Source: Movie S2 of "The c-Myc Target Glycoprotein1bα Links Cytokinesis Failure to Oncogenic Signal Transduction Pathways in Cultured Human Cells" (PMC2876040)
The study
The authors change the level of GpIbα, a subunit of the von Willebrand factor receptor and a transcriptional target of c-Myc, in cultured human cells and examine cell division. One set of lines is human foreskin fibroblasts immortalised with telomerase (HFF-hTERT): empty vector, p53 knockdown (shp53), GpIbα overexpression, or both together.

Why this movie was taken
It is one of two example movies cited with the live-imaging counts of division in these HFF-hTERT lines. The caption does not say which of the four lines is shown. Single panel, differential interference contrast (DIC) transmitted light, no fluorescent marker; grey levels reflect optical contrast, not a labelled protein. Cells were kept at 37°C on glass-bottom dishes on an inverted microscope. Frame interval and total duration are not given, and no clock is visible in the frames supplied. A white scale bar is visible in the first frame, but its length is not stated.

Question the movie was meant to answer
How does division proceed in this cell, and what is its outcome?

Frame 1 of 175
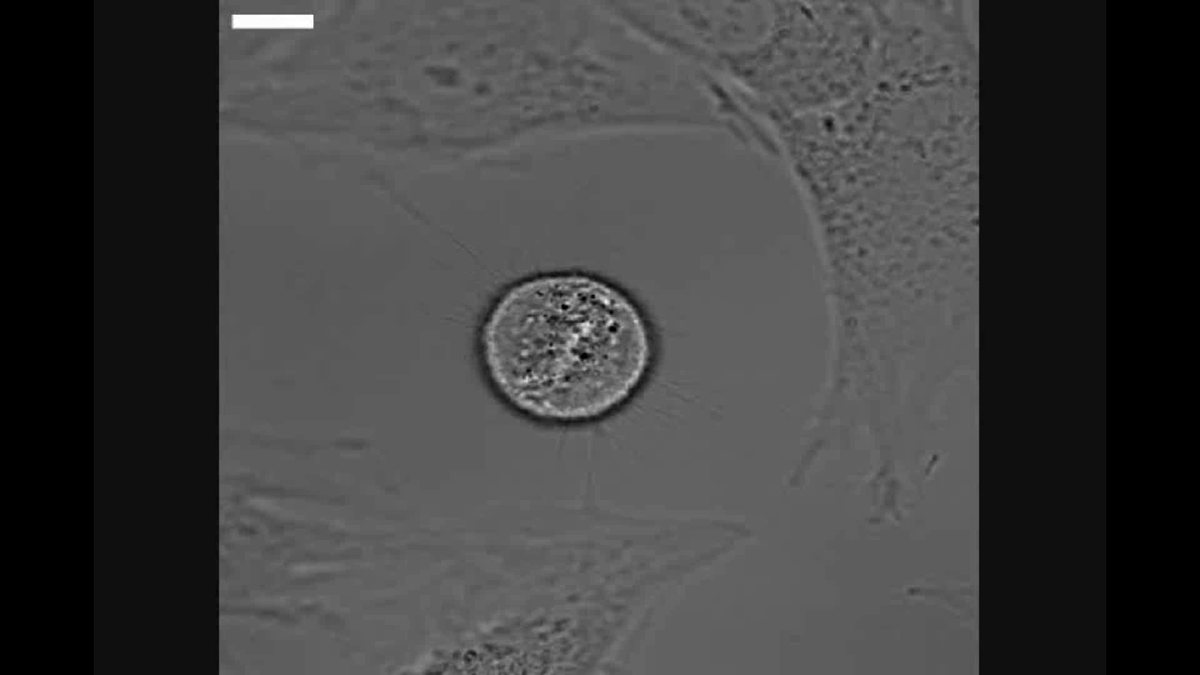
A human fibroblast has entered mitosis. It has pulled in its spread body and rounded up, so it stands tall enough to show strong optical contrast at its rim, while its interphase neighbours stay flat and granular around the gap. Thin retraction fibres still tether it to its former footprint. In other adherent cells, rounding comes from a stiffened actomyosin cortex working with osmotic pressure and loosened focal adhesions, and the fibres help orient the spindle and guide respreading.

Normally, chromosomes align at the spindle equator, and the checkpoint holds anaphase until the kinetochores are attached. The spindle then signals to the cortex through RhoA, an actomyosin ring contracts between the separating chromosome sets, and abscission cuts the last bridge. The experiment asks whether altered GpIbα, with or without p53 loss, disturbs this sequence. Failed furrowing would leave one tetraploid, often binucleate cell, which p53 would normally tend to restrain from cycling further. We don't know which line this cell belongs to.

At this moment the cell has no furrow and no elongation toward opposite poles, so it has not begun cytokinesis. Granular organelles crowd the interior and no metaphase plate is clearly resolved, so it is probably between prometaphase and metaphase.

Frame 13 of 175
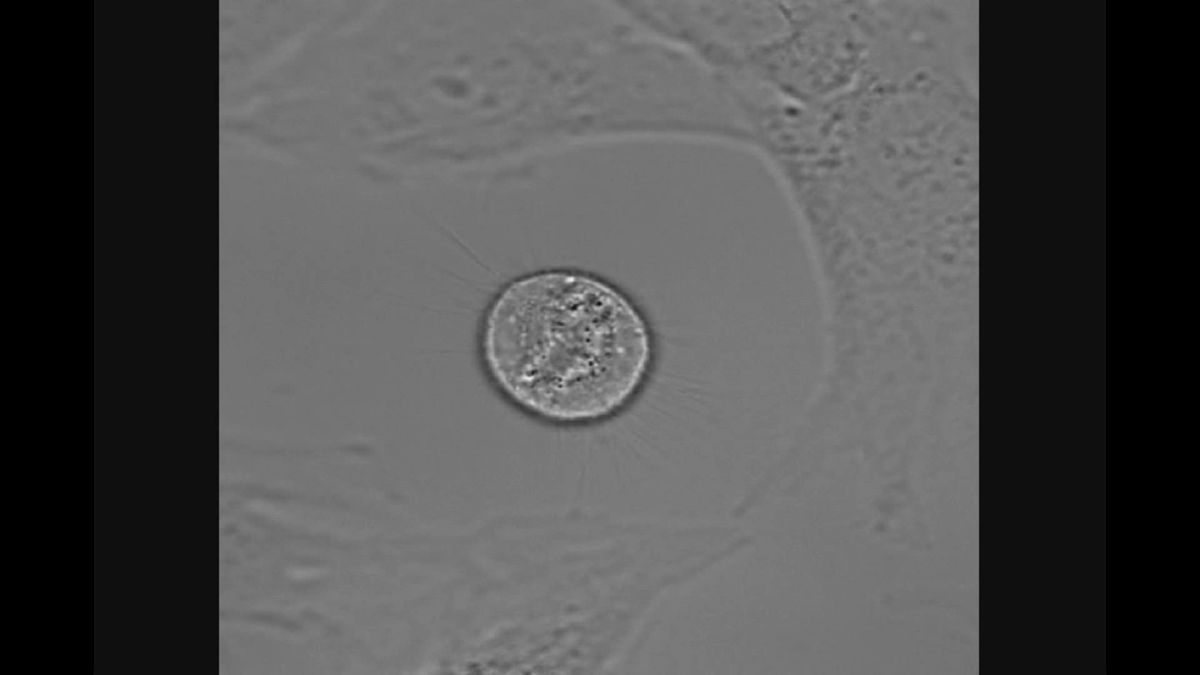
The cell is still held in mitosis before anaphase. It keeps the same round outline and diameter, with no elongation or furrow, and its retraction fibres still anchor it to the old footprint, so its cortex is probably keeping steady tension while the spindle works inside.

What changes is the middle of the cell. The dark granules already formed a broad band across it in the first frame, with clearer cytoplasm on two opposite flanks, and that band keeps nearly the same direction. Now its centre has lost most of its dark granules, which are left around a smoother core. In human cells the spindle occupies a zone free of endomembranes, with organelles packed outside it (PMC10336565), so the core may be the spindle region coming into view. A shift in focus could account for part of it, since the neighbours also look softer. No chromosome plate is resolved, so metaphase remains unproven.

The interphase neighbours remain motile: one prong of the flanking fibroblast's forked lower margin has lengthened toward the cell below, while the other prong persists. The earlier frames of this interval are one held image, so all this is a single time step, and it gives only a rough idea of how long mitosis lasts.

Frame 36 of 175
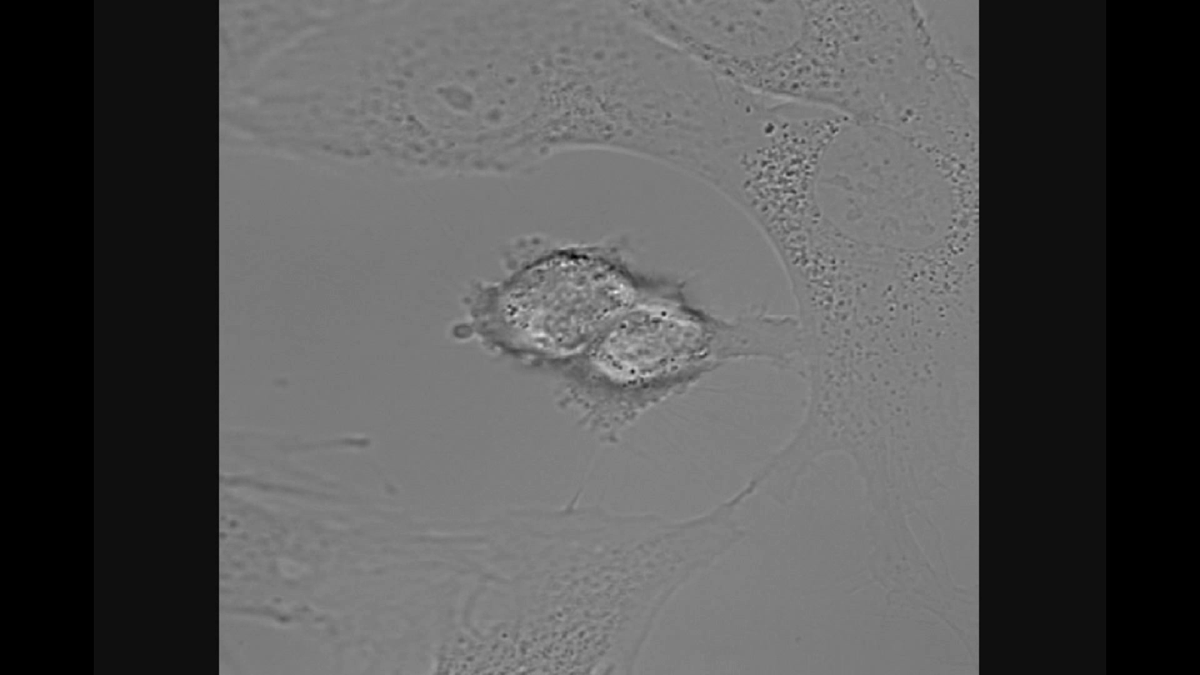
The cell has passed through anaphase and furrowed, and its two daughters are already leaving the rounded state. It stayed round early in the interval, then became two rounded lobes joined at a narrow waist, so the contractile ring closed at least most of the way. The lobes separated across the earlier granule band, toward its clearer flanks and roughly along the longest retraction fibres, which strengthens the idea that the spindle had organised that pattern.

The daughters now flatten, with ruffled, blebbing margins. One sends a broad lamella to the flanking fibroblast, and a granular skirt spreads beneath the pair. In other cells, falling Cdk1 activity lets focal adhesions rebuild and Rac-driven actin push respreading. Granules ring a smoother centre in each daughter, probably around a reforming nucleus.

The daughter bodies press closely together again, which fits ordinary respreading around a midbody but could also precede furrow regression. No midbody or cut bridge is resolved, so abscission remains unproven.

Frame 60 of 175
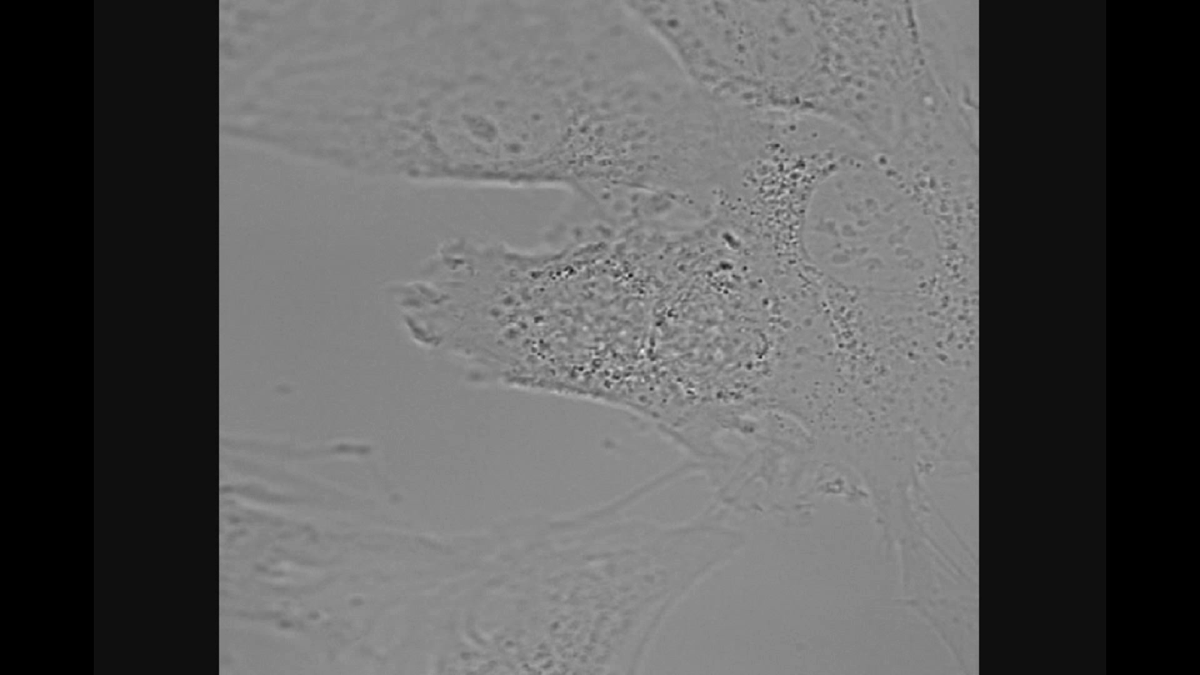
The daughters have respread almost completely and lie so closely together that their cytoplasm looks almost like one sheet holding two granule-rimmed domains, so furrow regression cannot yet be excluded. The tall lobes flattened first, side by side, pushing a ruffled lamella into open space. Ruffling margins then reached the upper fibroblast and the lower edge of the flanking one, and the pair now appears to overlap or abut both. Rac- and Arp2/3-driven actin assembly with new adhesions probably powers this.

The open cleft is gone, and a smooth, probably tensioned lower margin runs beneath both domains. If the ring had failed to hold the membrane at the midbody, the cytoplasm would rejoin and leave one binucleate cell. However, the lobes were never seen to collapse into one rounded body, and a dark, granule-lined seam now lies between the domains, so closely overlapping daughters fit at least as well. Neither a midbody nor sharp nuclear envelopes are resolved. The test is whether the two domains migrate apart or keep sharing one outline.

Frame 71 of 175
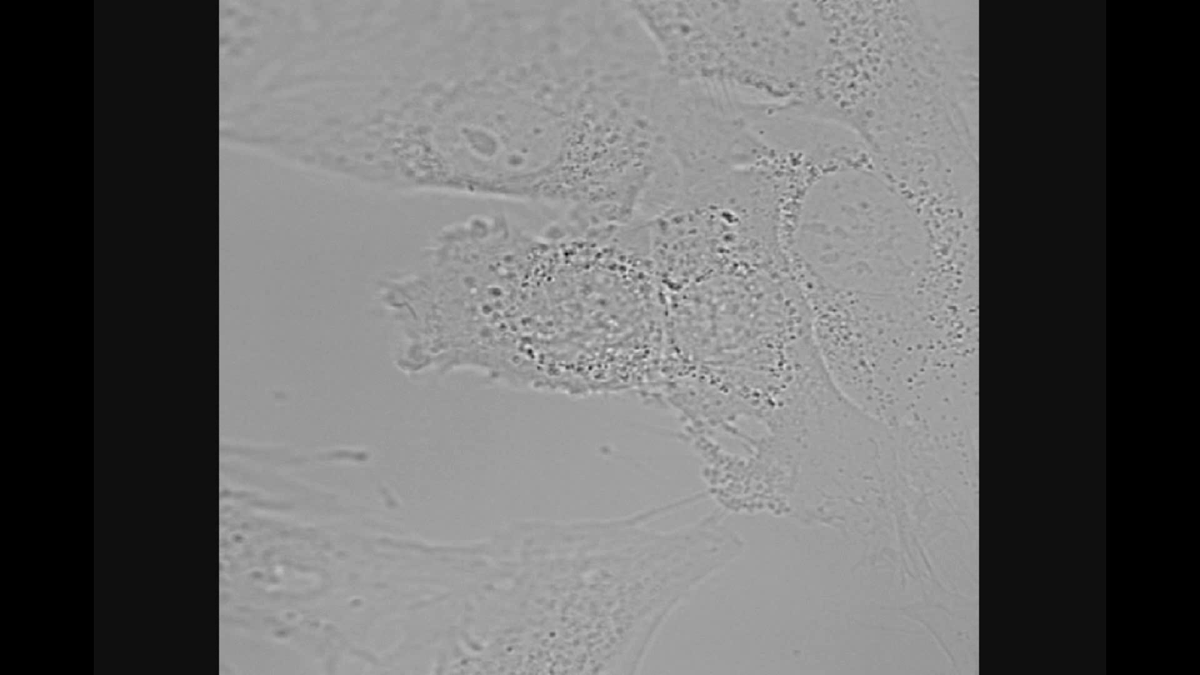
The two domains are becoming more distinct, so furrow regression now looks less likely than it did at frame 60. The seam has sharpened into a thin, granule-lined boundary across most of the pair, and each domain has its own rim of granules around a clearer centre, probably a reforming nucleus. The smooth margin they seemed to share has also broken up: one daughter ruffles into open space while the other sends a granular process toward the lower fibroblast. Separate polarity like this fits two cells pressed together, each probably driving its own Rac-dependent protrusion.

The granules probably cluster as dynein carries organelles toward each centrosome. Binucleate cells can also form two such clusters, and better focus may sharpen the seam, so the case is not closed. A dark spot on the seam could be a midbody or just granules.

The flanking fibroblast has drawn its granules closer around its nucleus, and a curved cell edge now shows between it and the nearer daughter, suggesting overlapping cells rather than fusion.

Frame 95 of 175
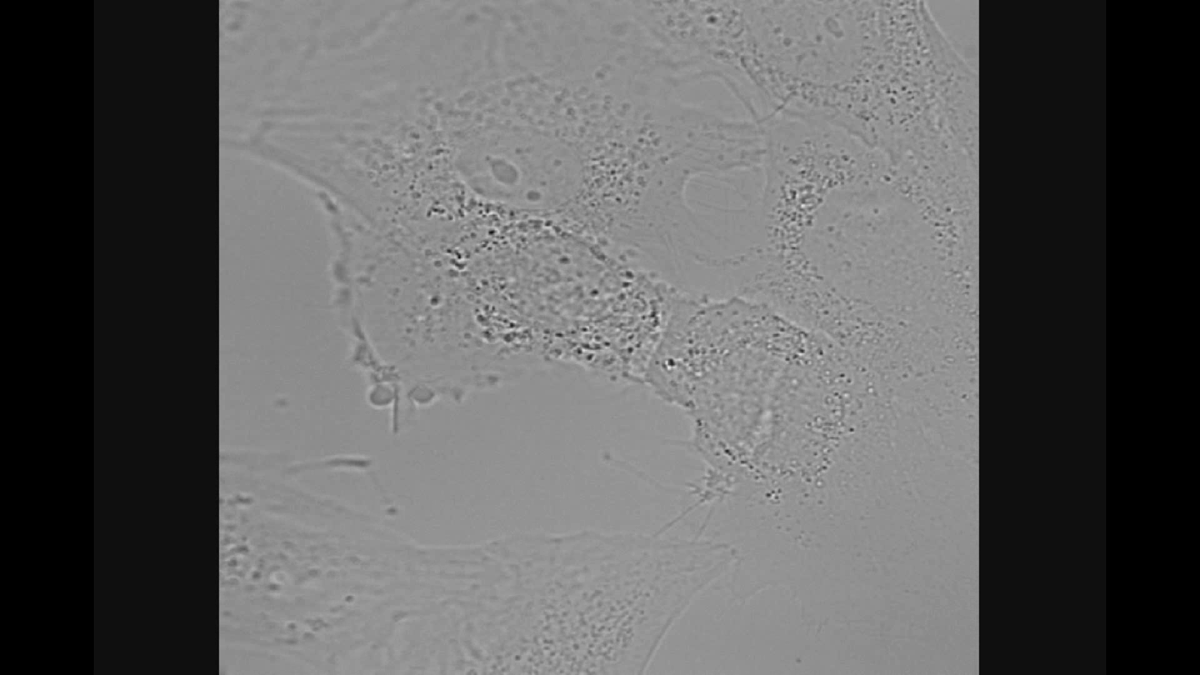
The two domains are moving apart, which is the behaviour expected of two daughters and strong evidence against the furrow regression suspected at frame 60. The distance between their granule-rimmed centres grows from about 1.8 to 2.9 scale-bar lengths. One daughter has shifted against the upper fibroblast while the other has moved down beside the flanking one, and between them a narrower contact zone is crossed by a pale, granule-poor boundary. Each is probably pulling on its own adhesions. A single binucleate cell could stretch into a dumbbell, but it would not readily explain this boundary.

The first daughter's spiky, ruffling front has given way to a broad, thin lamella with small blebs at its edge. That edge runs on into the margin of the upper fibroblast, so the lamella may belong to either cell or to both overlapped. The second daughter's body has advanced toward its granular process, which has shrunk to a spiky tuft still tethered by thin fibres, probably as adhesions there let go.

No midbody or cut bridge is resolved, so a thin intercellular bridge could persist and abscission remains unproven.

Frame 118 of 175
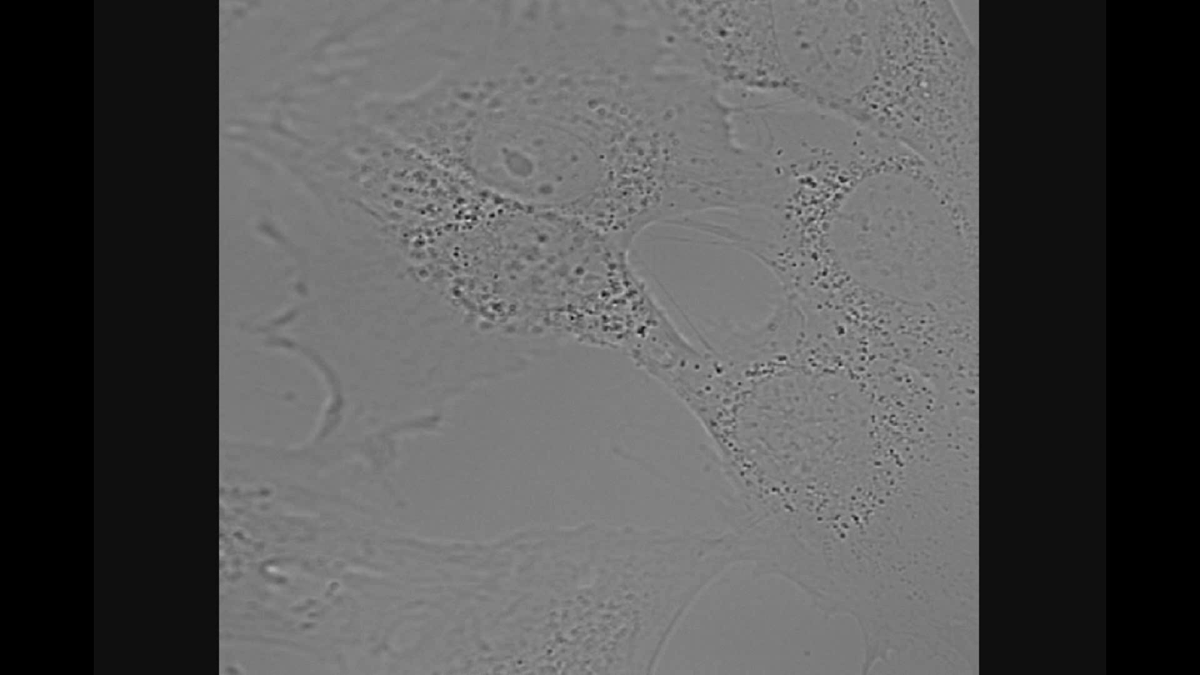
The daughters are pulling farther apart, but a granule-bearing neck still joins them, so separation is advancing without being proven complete. Their centres go from about 2.9 to 4.1 scale-bar lengths apart over two time steps, as the broad contact zone narrows into this neck and the neck then lengthens. Midway, a sharp cell edge still cuts across the neck between the first daughter's granular end and the second daughter's clearer cytoplasm, which supports frame 95's boundary and favours overlapping tails over persisting shared cytoplasm. In the last view that edge is no longer resolved, and the neck is broader than a typical midbody bridge, so the case stays open. Its smooth concave edge suggests cortical tension, probably from each daughter pulling on its own adhesions.

The second daughter has flattened beside the flanking fibroblast. It now shows a smooth oval nuclear region rimmed by granules, consistent with return to interphase. Its spiky tuft has given way to a smooth margin, while the thin lamella beyond the first daughter has spread farther into open space.

A cell-free gap crossed by fine fibres has widened between the first daughter and the flanking fibroblast, probably as their overlapping margins retract.

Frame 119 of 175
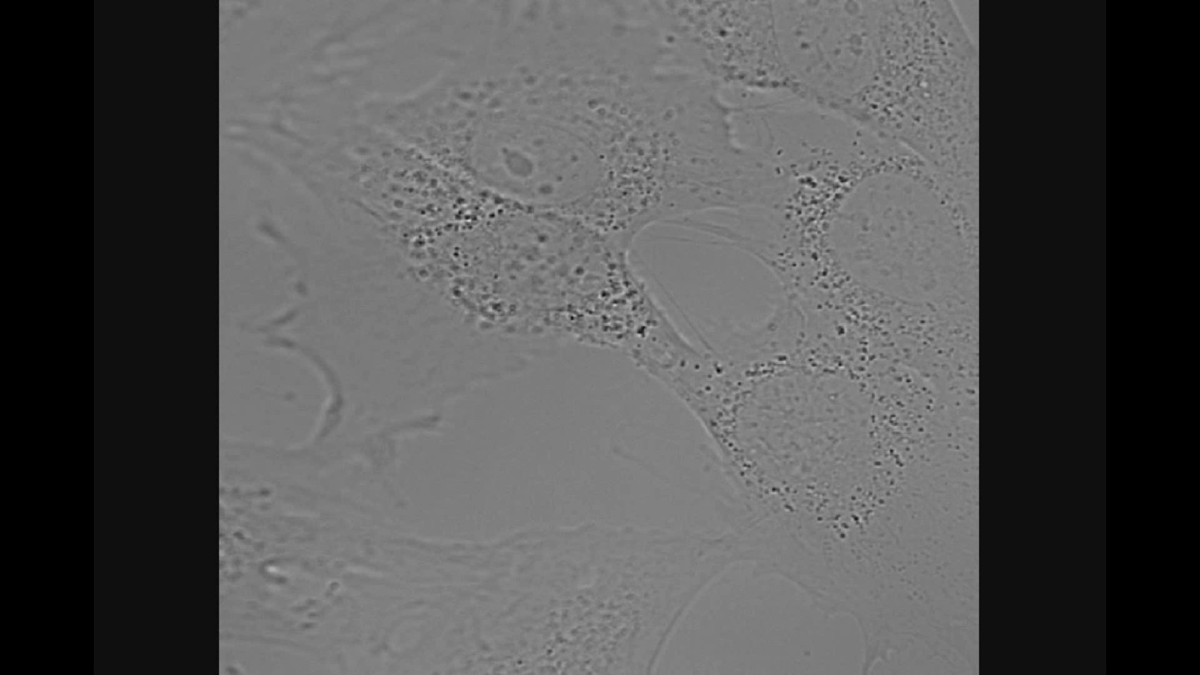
The daughters have not visibly changed: the granule-bearing neck still joins them with the same smooth concave edge, and the first daughter's thin lamella keeps the same outline and folds. Even individual granules, which motors and diffusion normally jostle within seconds to minutes in living fibroblasts, hold their positions, so this is probably a repeated or nearly simultaneous image rather than a real pause in the cells. The neck's persistence here therefore says nothing about its stability, and whether it is overlapping tails or shared cytoplasm, and whether abscission has occurred, remains open.

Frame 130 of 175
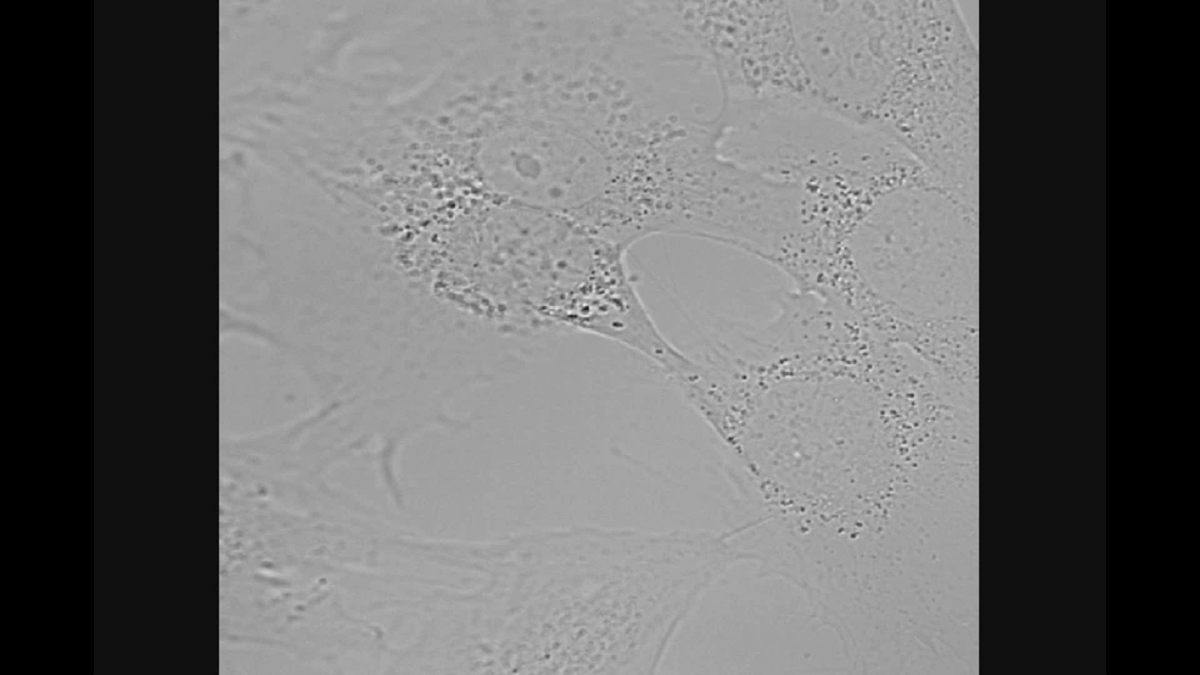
The daughters remain joined, but the neck is being drawn into a more slender, granule-poor strand, so they are still separating rather than merging. The first daughter's granular body has pulled back from the neck toward the upper fibroblast, leaving a tapered tail with sharp, smooth edges and only a few large granules. Adhesion-anchored traction at both ends, plus actomyosin tension, would stretch the link this way. No midbody or cut end is visible, so shared cytoplasm, overlapping tails and incomplete abscission all remain possible.

Each daughter keeps a single smooth, granule-rimmed nuclear region. The first daughter's contains dark spots, possibly reforming nucleoli, which fits early G1.

The flanking fibroblast has shifted away from the pair, and a curved edge now shows between it and the second daughter, supporting contact or overlap rather than fusion. The folds in the thin lamella beyond the first daughter have rearranged, so its margin is still remodelling.

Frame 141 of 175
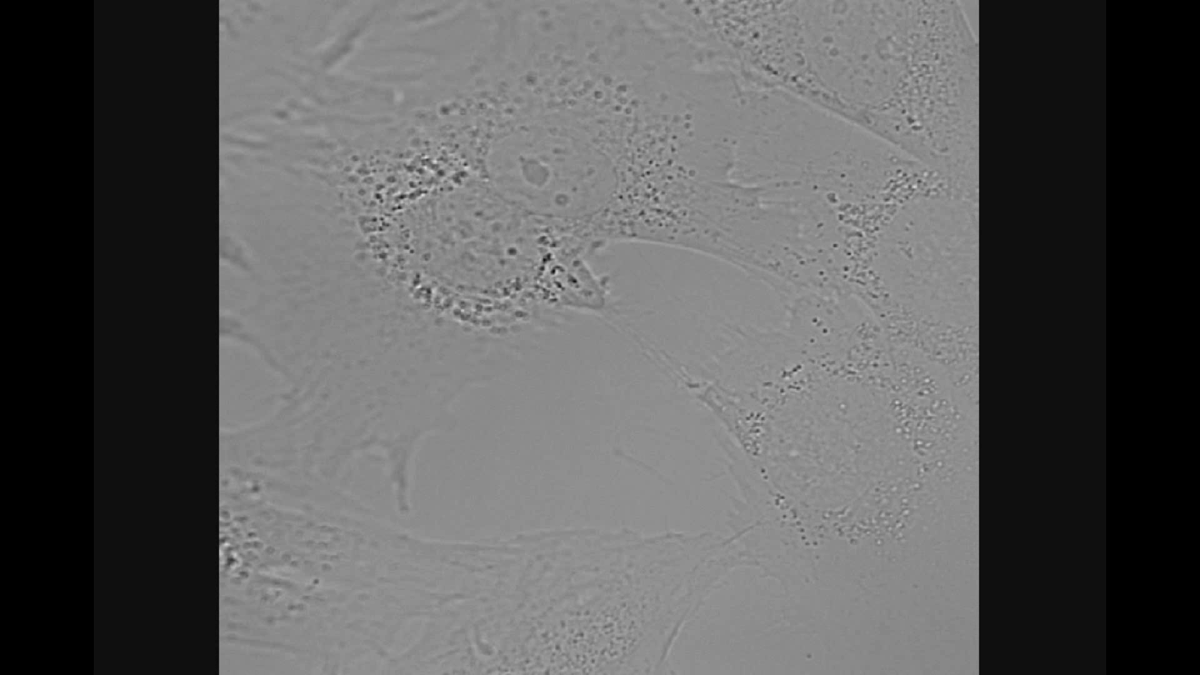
The daughters have lost the neck that joined them, so the division appears to be yielding two separate cells rather than one binucleate cell. The loss falls within one time step, in which their centres jump from about 4.4 to 5.6 scale-bar lengths apart, the largest single step so far, as if a tether had let go. The first daughter now ends in a blunt, folded stub drawn close to its body, the second keeps a short wrinkled tail with a dark spot at its tip, and only two fine, nearly parallel threads cross the open space between them. Such stubs suggest recoil of tails that had been under actomyosin tension, with the threads probably retraction fibres still held by adhesions.

Whether the neck was overlapping tails that let go or a cytoplasmic link that broke isn't resolved. In other cells ESCRT-III cuts the bridge, and a drop in pulling tension can trigger this (PMC9730121). Traction can also rupture it, as in human fibroblasts whose midbody had been lost in suspension (PMC5823655). A thread could still be an uncut bridge.

Each daughter still shows one nuclear region, which argues strongly against the furrow regression raised at frame 60. The second daughter's paler granules are probably a focus effect.

